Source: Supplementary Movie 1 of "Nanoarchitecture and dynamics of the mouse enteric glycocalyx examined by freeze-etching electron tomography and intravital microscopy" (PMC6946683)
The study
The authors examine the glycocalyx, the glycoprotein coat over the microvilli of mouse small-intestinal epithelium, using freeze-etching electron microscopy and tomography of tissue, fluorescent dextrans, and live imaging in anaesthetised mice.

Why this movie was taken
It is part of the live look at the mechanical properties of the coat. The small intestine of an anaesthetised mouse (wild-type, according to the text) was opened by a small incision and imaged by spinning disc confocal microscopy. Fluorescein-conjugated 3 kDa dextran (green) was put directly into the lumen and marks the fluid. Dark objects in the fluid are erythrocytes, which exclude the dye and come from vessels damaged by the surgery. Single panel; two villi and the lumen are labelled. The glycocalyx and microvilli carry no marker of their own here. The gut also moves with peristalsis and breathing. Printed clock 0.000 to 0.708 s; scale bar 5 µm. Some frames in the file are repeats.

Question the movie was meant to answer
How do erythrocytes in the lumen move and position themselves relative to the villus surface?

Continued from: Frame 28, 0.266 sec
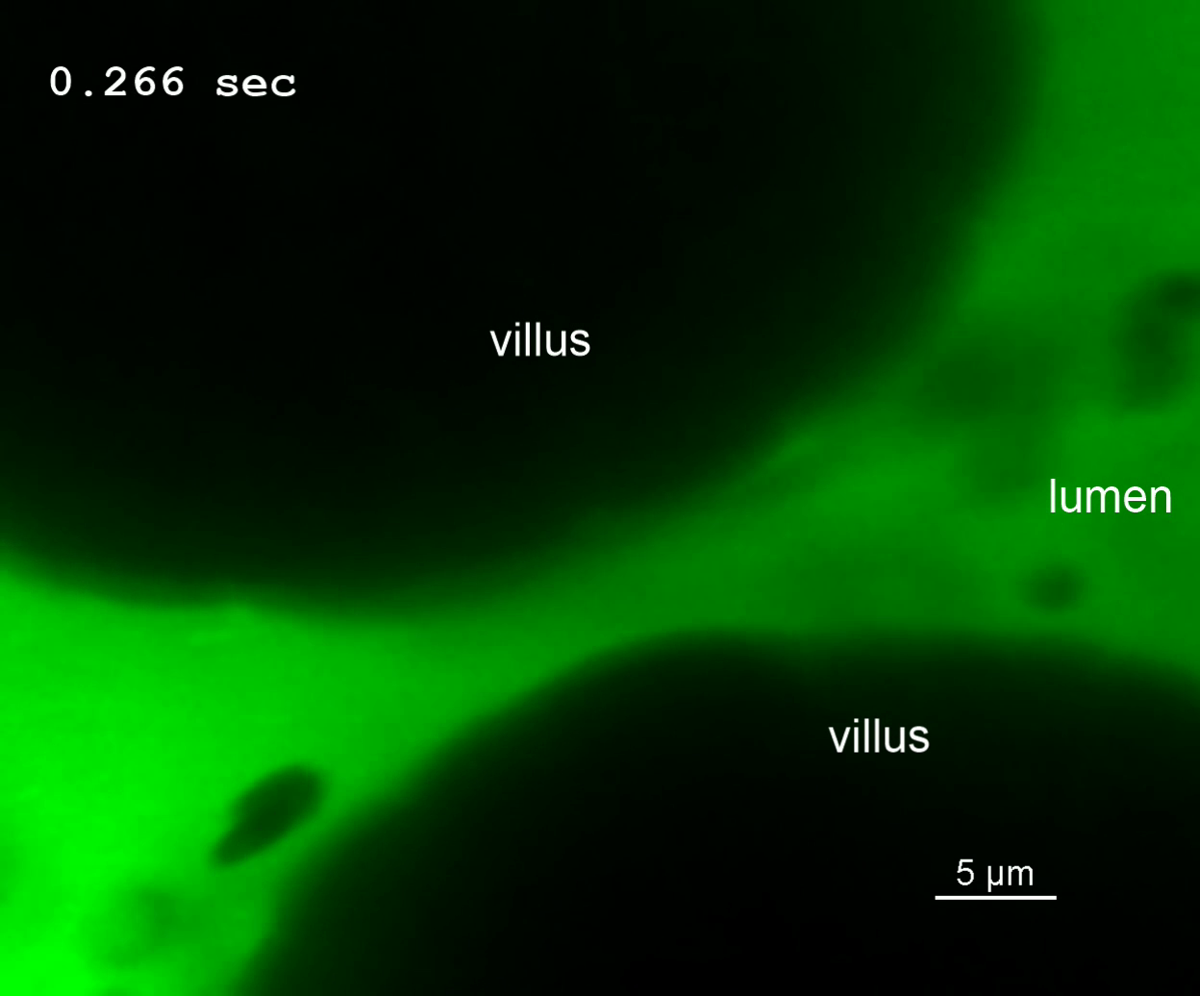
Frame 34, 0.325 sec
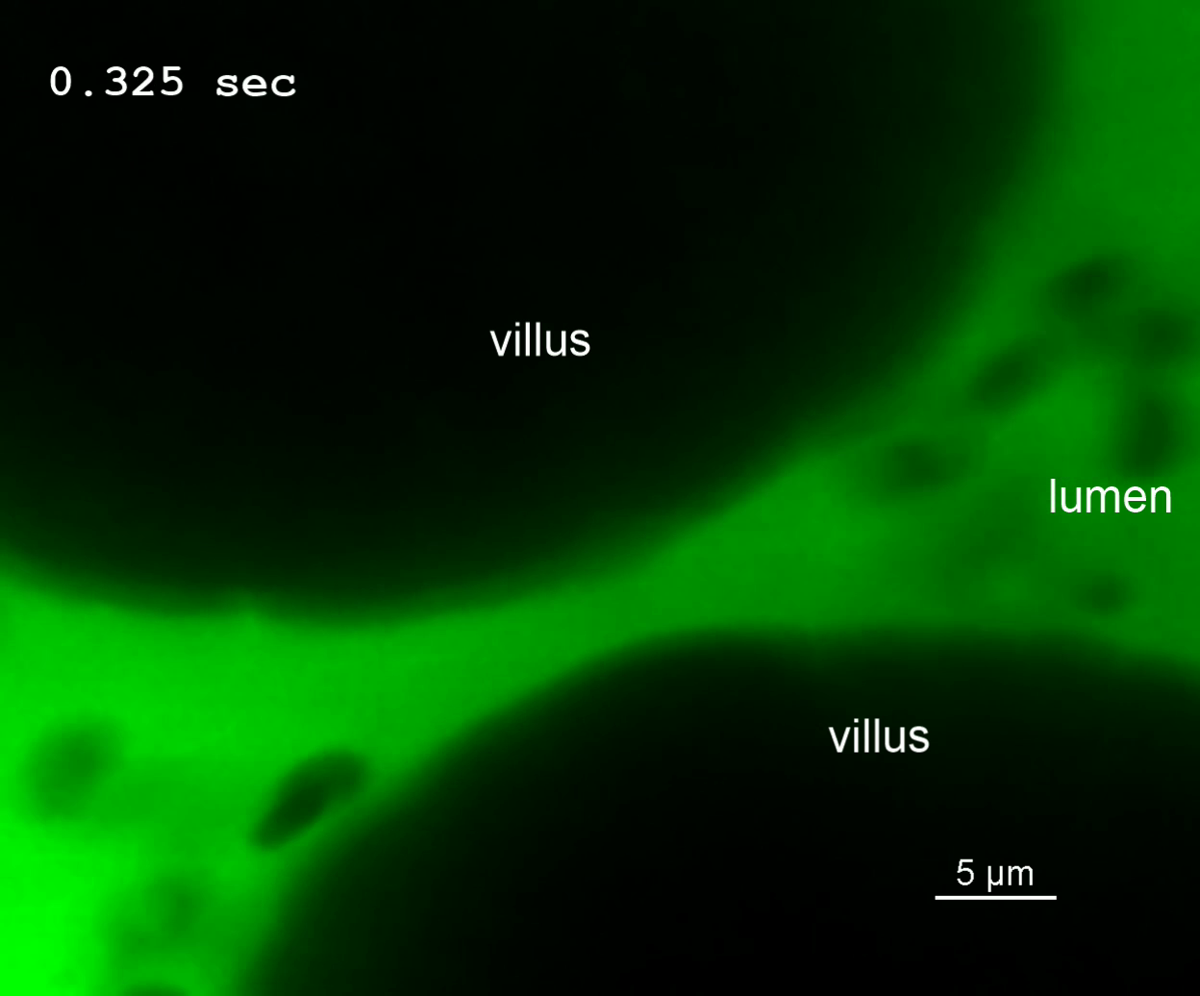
Erythrocytes leave the neck without being held at either villus and slow as the channel opens. Matched by order and spacing, two cells leaving along the upper villus each move about 5 µm in 30 ms (roughly 160 µm/s), while those farther out advance about 2.5-3.5 µm per step. The upper villus drifts less than 1 µm, so tissue motion cannot account for this. The leaving cells sharpen as they slow, which fits less motion blur or refocusing. One began as a streak merging with the upper villus edge and is now separated by dextran-filled fluid, so any contact with the coat was too brief or weak to hold it.

The neck keeps narrowing, to about 4.7 µm, as surface features on the two villi approach each other. This closure, only a few µm/s, is far too slow to drive the flow by itself.

The crest cell travels about 2 µm, or about 1.5 µm relative to the lower villus, its gap intact. The flank cell moves about 1.7 µm (about 1.2 µm relative to the tissue), still aligned with the epithelium; shear and wall drag suffice to explain its pace. Behind it, a blurred cell shifts perhaps 1 µm, but it cannot be securely identified as the slow neighbour. Another erythrocyte enters upstream, so supply has resumed after the earlier clearing.

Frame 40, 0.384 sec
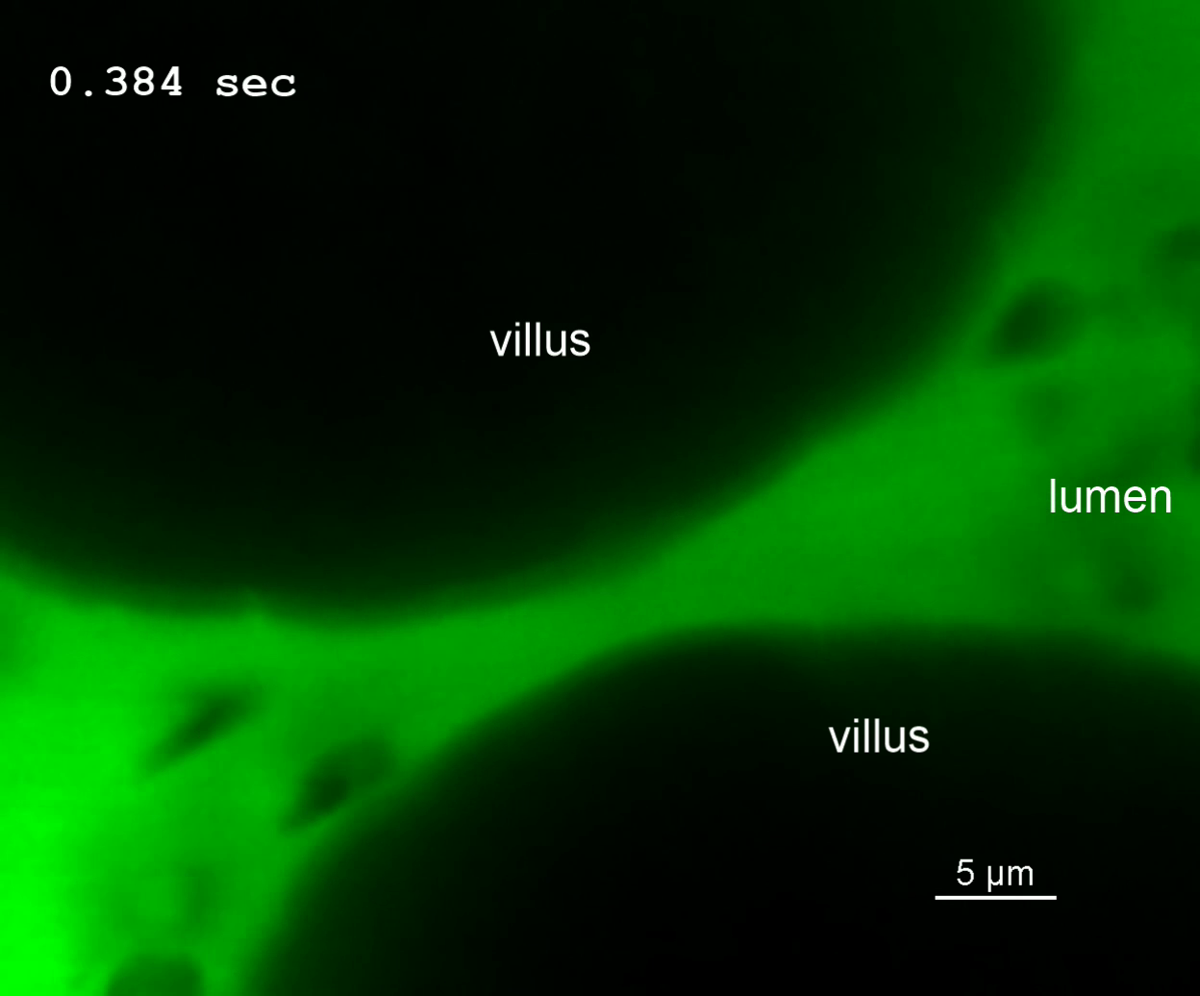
Luminal fluid shears and turns the erythrocytes as it carries them past nearly still villi. An upstream cell far from both walls advances about 2.3 µm in the first 30 ms and 3.3 µm in the next, while the flank cell near the lower epithelium moves only 0.6-0.8 µm per step. This contrast fits wall drag, and the flank cell's gap persists. The faster cell changes from a rounded profile to a slender one, probably turning edge-on. Its axis is tilted from its path, so motion blur alone cannot explain the narrowing.

Beyond the neck, one cell travels about 6 µm over both steps. Its neighbour nearer the upper villus, if correctly matched, moves only 2.5-3 µm, passing from streak to broader outline as if tumbling. Its trailing margin meets the blurred villus edge, so drag or brief contact with the coat could slow it, but it keeps moving. The crest cell slows to about 0.5 µm per step and fades, so defocus limits that reading.

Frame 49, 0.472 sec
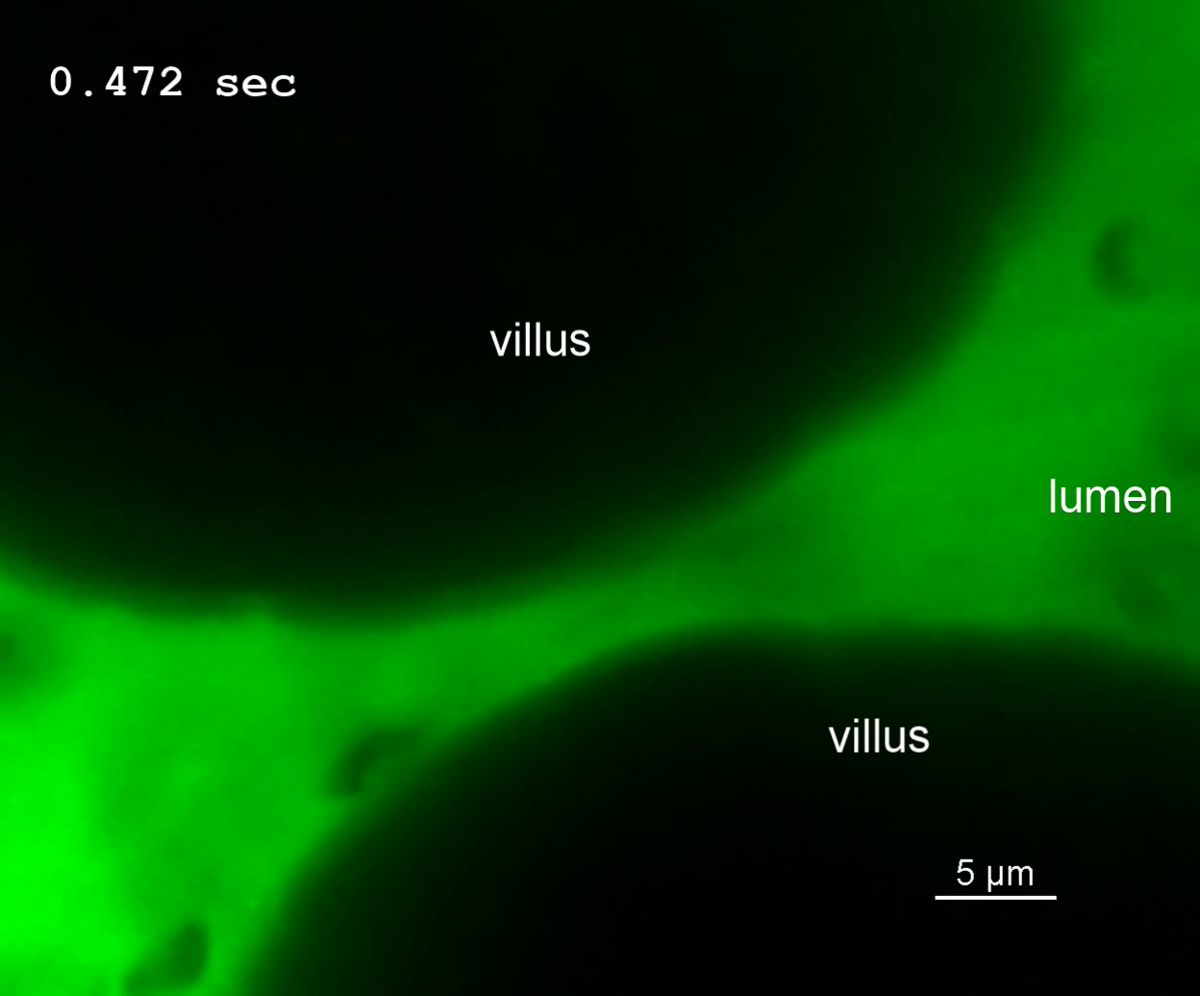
Flow through the neck still depends strongly on position, fast in mid-stream and slow along both nearly still villi. The slender mid-channel erythrocyte advances about 4 µm in the first 29 ms (roughly 145 µm/s), then loses its distinct outline as it enters the neck. A faint streak nearly 10 µm long there, then a broad shadow at the exit, are probably its continuation, which would put it near 300 µm/s. Matching positions cannot prove it is one cell, but the long streak fits fast motion during the exposure.

The flank cell covers only about 2 µm in the whole 88 ms (about 23 µm/s). It takes on a curved, pale-centred outline, consistent with a dished disc turning in shear. The fluid beneath it is now only a dim band, no brighter than about two thirds of the nearby cell-free fluid, and the leading tip nears the blurred epithelial edge, so its separation from the coat is less certain. Upstream, another slow cell narrows, probably also turning.

Beyond the neck, the cell whose margin met the upper villus is now clear of it by a few micrometres. It turns from a ring, as a biconcave disc seen face-on would look, to a crescent, so any contact with the coat did not hold it. Its steps shrink from about 2 to 0.8 µm as the lumen widens.

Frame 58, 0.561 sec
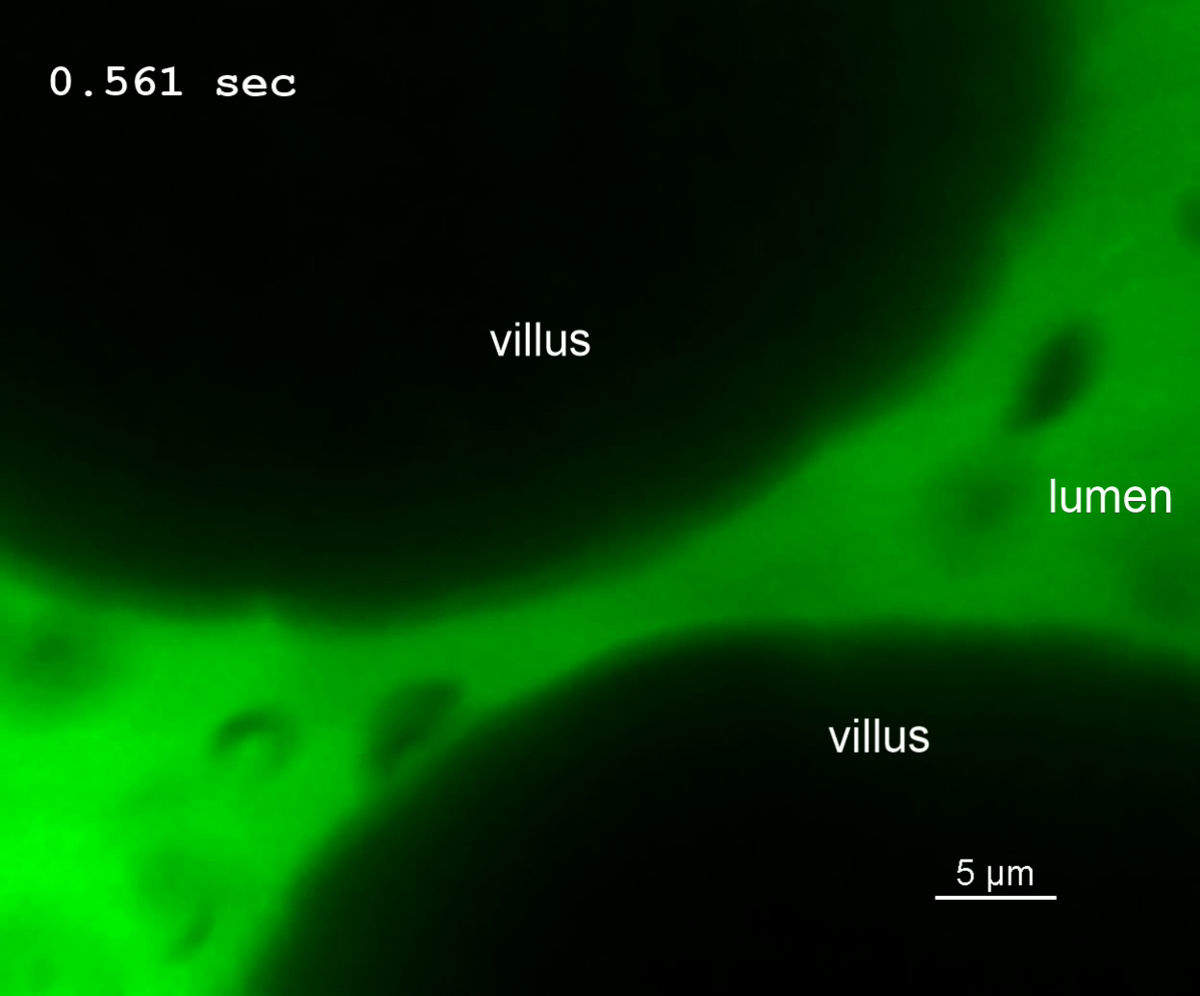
The stream leaving the neck still carries erythrocytes off the upper villus, but wall distance in this plane no longer predicts their speed. The broad shadow at the exit meets the upper villus edge, then resolves into two cells. The slender cell emerging nearer the villus advances about 3 µm in the last 30 ms, while its defocused mid-channel neighbour moves about 2 µm. The neighbour probably lies at another depth, perhaps nearer tissue out of view. The slender cell sharpens as it slows, with dextran now clearly between it and the villus, so neither cell was held.

Upstream, both villi stay nearly still while the flank cell creeps about 2.1 µm in 89 ms (about 24 µm/s). It broadens to a pale-centred oval, probably turning further face-on. Its rear margin blurs into the epithelial edge, so light contact with the coat is possible, but not firm attachment. A second slow traveller, a blurred cell beside the upper villus, now creeps up to 1 µm per step with fluid still visible between them. Farther from the wall, a ring-like cell comes into focus, renewing the supply.

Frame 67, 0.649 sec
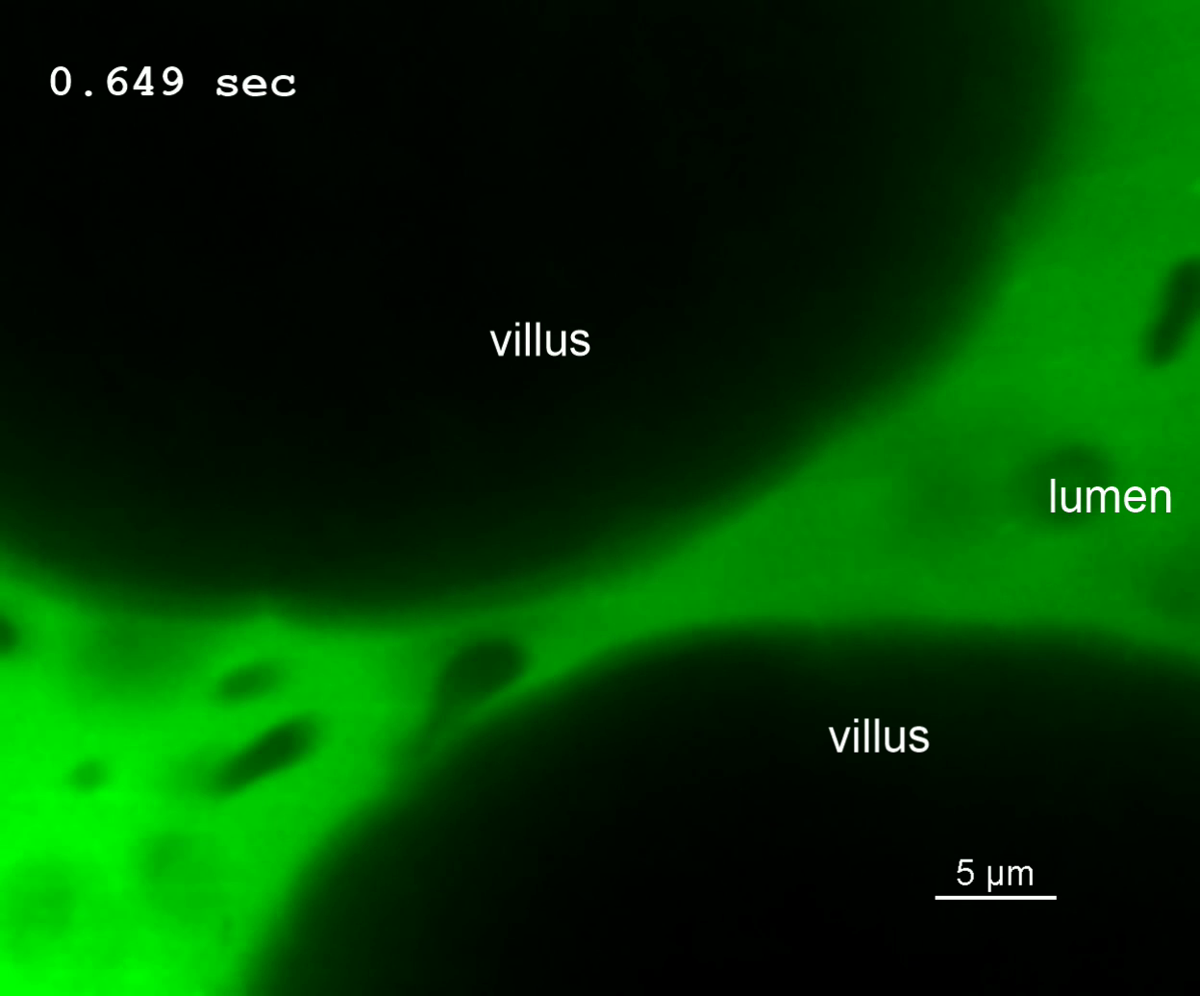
Shear carries the flank cell into the neck without either villus holding it. It advances about 3 µm in 88 ms (roughly 35 µm/s, faster than before) past nearly still tissue, as expected where the channel narrows. Its front becomes a rounded head and a thin tail trails back to the blurred epithelial edge. The tail could be the rim of a tilting disc, membrane drawn out by flow, an adjoining fragment, or a brief tether to the coat. Since the cell speeds up, any tether must be weak.

Along the upper villus, the blurred cell also creeps about 2.8 µm in 88 ms (roughly 32 µm/s). The fluid between them dims until its margin merges with the epithelial edge, so contact with the coat is possible, yet the cell is not stopped.

The ring-like cell, farther from either wall, moves about 2 µm per step and nearly catches the flank cell, then loses its outline, either by speeding into the neck or leaving focus. Behind it, another cell sharpens into a slender profile aligned with the channel while advancing about 1.5-2 µm per step, and more cells come into focus. Beyond the neck, the slender cell's steps shrink from about 2.3 to 1.5 µm as the lumen widens.

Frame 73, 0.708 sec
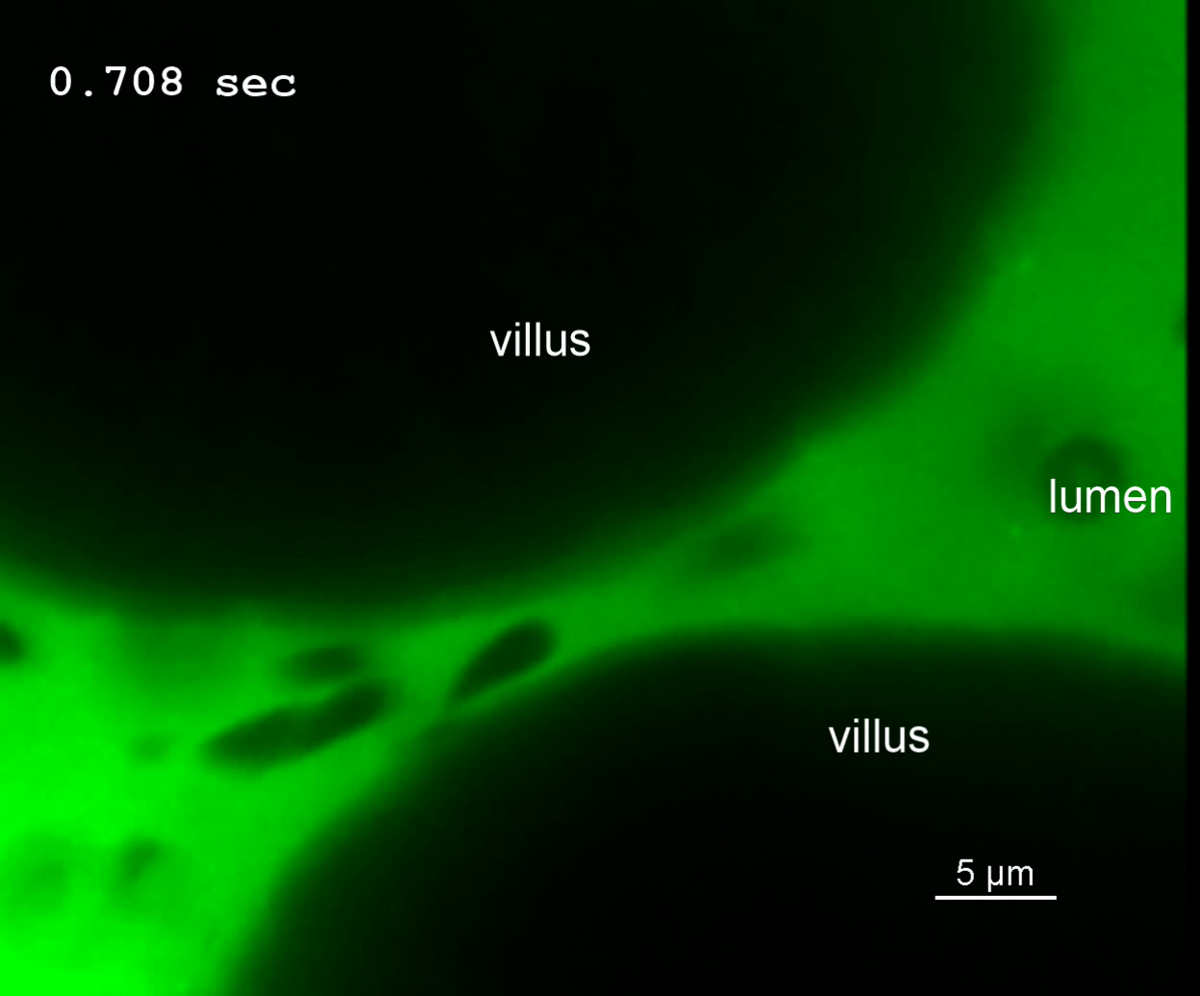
The stream keeps delivering erythrocytes to the neck without the coat capturing any. The flank cell moves forward about 1.5 µm, or about 2 µm relative to the villi (roughly 35 µm/s), almost unchanged. The villi shift back about 0.65 µm together, and a blank margin opens at the field edge, so realignment of the recording, rather than gut movement, probably makes this shift. The flank cell becomes a slender, tapered profile along the epithelium as its tail shortens. Dextran now shows brightly beneath its body, which favours a tilting rim or recoiling membrane, although a brief tether that released remains possible.

Behind it, the slender cell and its smaller companion advance about 3 µm and close on it, as expected for cells farther from that wall. A second cell sharpens directly behind the slender one; they travel in line, touching or overlapping in depth. The blurred cell creeps another 2 µm, its margin still merged with the upper villus edge. Beyond the neck, a blurred cell appears beside the upper villus, probably the ring-like cell after crossing at roughly 200 µm/s; brief contact there cannot be excluded.

Across the movie, shear and wall drag explain most positions. The visible gaps fit a non-adhesive coat, but its thickness and stiffness remain unmeasured.

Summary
Luminal fluid flows through a neck between two villi, carrying erythrocytes that leaked from surgically damaged vessels. Dextran marks the fluid; the enterocytes' glycocalyx is unmarked. Between 0.030 and 0.118 s, erythrocytes cross the neck at about 150-250 µm/s and slow where the channel widens. The neck clears of distinct cells around 0.266 s, then more arrive, one probably crossing near 300 µm/s by 0.472 s. Meanwhile the neck narrows from about 5.5-6 µm to 4.5 µm, mostly between 0.177 and 0.354 s, and stays narrow.

Cells near the walls lag. The crest cell, only about 3 µm across and so possibly a fragment or a cell cut by the optical section, moves about 6 µm by 0.266 s, then fades from focus. The flank cell moves about 17 µm over the whole movie (about 20-40 µm/s later on), turning from a broad to a slender profile (0.266 s), to a curved one (0.472 s), and to a tapered one (0.708 s). A blurred cell creeps along the upper villus at about 30 µm/s from 0.53 s. Shear and wall drag explain most of this. Slow pressure from peristalsis or breathing probably drives the flow, but neither is measured here.

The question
The movie answers this partly. Erythrocytes travel fast in mid-channel and slowly beside the villi, turning and often lying along the channel or epithelium. No cell followed throughout stays fixed to a villus. A dextran-filled gap lies beneath the crest cell at 0.089 and 0.266 s, and beneath the flank cell's body at 0.266 and 0.708 s, about 1.5-2 µm between blurred edges. A coat about 1 µm thick, as known for mouse small intestine (PMC12172626), could fit inside it. The flank cell's gap dims to a faint band around 0.472 s, and the blurred cell's margin merges with the upper villus by 0.649 s, so contact remains possible. The slow flank neighbour crept steadily relative to the tissue before it was lost, so a firm tether is unlikely. The gaps fit a non-adhesive coat, but wall-induced lift on deformable red cells (PMC10374106) could also produce them. The coat's thickness and stiffness remain unmeasured.

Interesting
The flank cell trails a thin tail toward the epithelium at 0.649 s, which shortens by 0.708 s. It could be a tilting rim, stretched membrane or a weak, brief tether. I favour the rim; confidence in a tether is low. Fast volume imaging with labelled erythrocyte membrane and glycocalyx, before and after mucinase, would test this.

Dextran stays brighter upstream although mid-stream fluid should cross the neck within about 0.1 s. A true concentration difference should largely be carried downstream unless depth or side flows maintain it. Uneven illumination or fluid depth seems likelier (moderate confidence). A uniform dye control and bleaching a spot in the flow could separate these.

Flow keeps one direction for 0.7 s while the neck narrows by about a fifth. The villi may approach each other, or the plane may shift to where they lie closer (the first is somewhat favoured, because surface features on both converge). Closing at a few µm/s could not itself drive flow of 200 µm/s; distant gut contraction, breathing or leakage through the incision could. The recording seems to have been realigned, so the villi's stillness does not show that the gut was still. Unaligned volume imaging with breathing and pressure traces, with peristalsis paused, would help.

